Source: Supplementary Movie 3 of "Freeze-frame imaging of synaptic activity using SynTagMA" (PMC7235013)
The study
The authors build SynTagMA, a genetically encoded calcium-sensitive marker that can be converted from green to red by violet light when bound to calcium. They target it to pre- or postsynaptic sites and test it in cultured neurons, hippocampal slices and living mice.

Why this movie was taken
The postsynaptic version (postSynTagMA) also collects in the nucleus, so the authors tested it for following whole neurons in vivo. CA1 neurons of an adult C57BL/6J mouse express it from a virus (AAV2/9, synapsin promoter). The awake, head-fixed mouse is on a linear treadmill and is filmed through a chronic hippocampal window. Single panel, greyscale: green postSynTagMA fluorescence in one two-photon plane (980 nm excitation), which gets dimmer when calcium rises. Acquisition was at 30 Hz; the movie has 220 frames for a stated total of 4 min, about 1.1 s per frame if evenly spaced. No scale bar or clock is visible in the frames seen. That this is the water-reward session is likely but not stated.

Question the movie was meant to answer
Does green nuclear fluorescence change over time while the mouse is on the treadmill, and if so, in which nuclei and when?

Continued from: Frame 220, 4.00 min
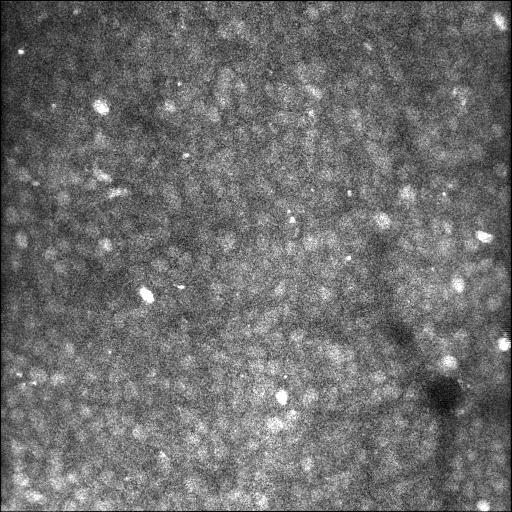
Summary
CA1 neurons carry postSynTagMA partly in their nuclei, and nuclear calcium makes it dim. Scattered single nuclei do this repeatedly. Roughly 70 of about 480 nuclei show at least one clear dimming; a typical one lasts about 9 s, some last more than 40 s, and most fall faster than they recover. Whole nuclei fade in place while neighbours stay bright. Examples are the nucleus midway between the lower bright body and the vessel (dark 0.88 to 1.72 and 3.29 to 3.56 min), the central one (1.26 to 1.68 and 2.43 to 2.54 min) and the one beside the lower vessel trunk (from 1.26, 1.79 and 3.56 min). Most nuclei stay steady.

The brain also jolts sideways, as at 1.19, 1.74, 1.88, 2.65 and 3.27 min, and stays displaced for most of 2.01 to 2.21 and 3.42 to 3.65 min. These shifts clip the vessel-side edge body and weaken the far-corner body and many puncta. Across the layer, dimming starts no more often near jolts than chance predicts.

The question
Yes. Green nuclear fluorescence dims and recovers in scattered nuclei throughout the 4 min, at different times in different cells, with no layer-wide response. Calcium is the best explanation: equally strong brightening is rare, neighbours are spared, and many events occur while the tissue is still. The published description of the movie says the same. Among the brightest bodies, the first (lost at about 2.06 and 2.72 min, back by 2.37 and 3.2 min) probably responds to calcium. The second (dim from 0.64 min), the slanted third (dim from 0.46 min and slowly returning) and the one beyond the vessel (nearly gone at 3.27 min) could reflect calcium, depth drift or both. The far-corner body largely follows movement. Brief or small responses could be hidden, and treadmill movement is not shown, so responses cannot be matched to running.

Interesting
First, the same nuclei dim two or three times, in changing combinations. The one beside the vessel trunk dims with the central nucleus at 1.26 min but without it at 1.79 min. These may be place-related or otherwise tuned neurons, which is a guess. Treadmill position recorded with the movie would test it.

Second, at about 1.26 min several distant nuclei dim within a second or two and most recover between 1.6 and 1.75 min. A shared input or a change of behavioural state could group them. A small depth change is the main alternative, though most nuclei around them do not change. A calcium-insensitive nuclear marker would separate these.

Third, some dimmings outlast a single burst by far. The purified sensor family releases calcium within seconds (PMC6202339), so long dark periods probably mean continued firing or slow clearance of nuclear calcium. Electrical recording from a labelled neuron, together with its nuclear signal, would show which. Sustained nuclear calcium would matter because it can drive activity-dependent transcription.

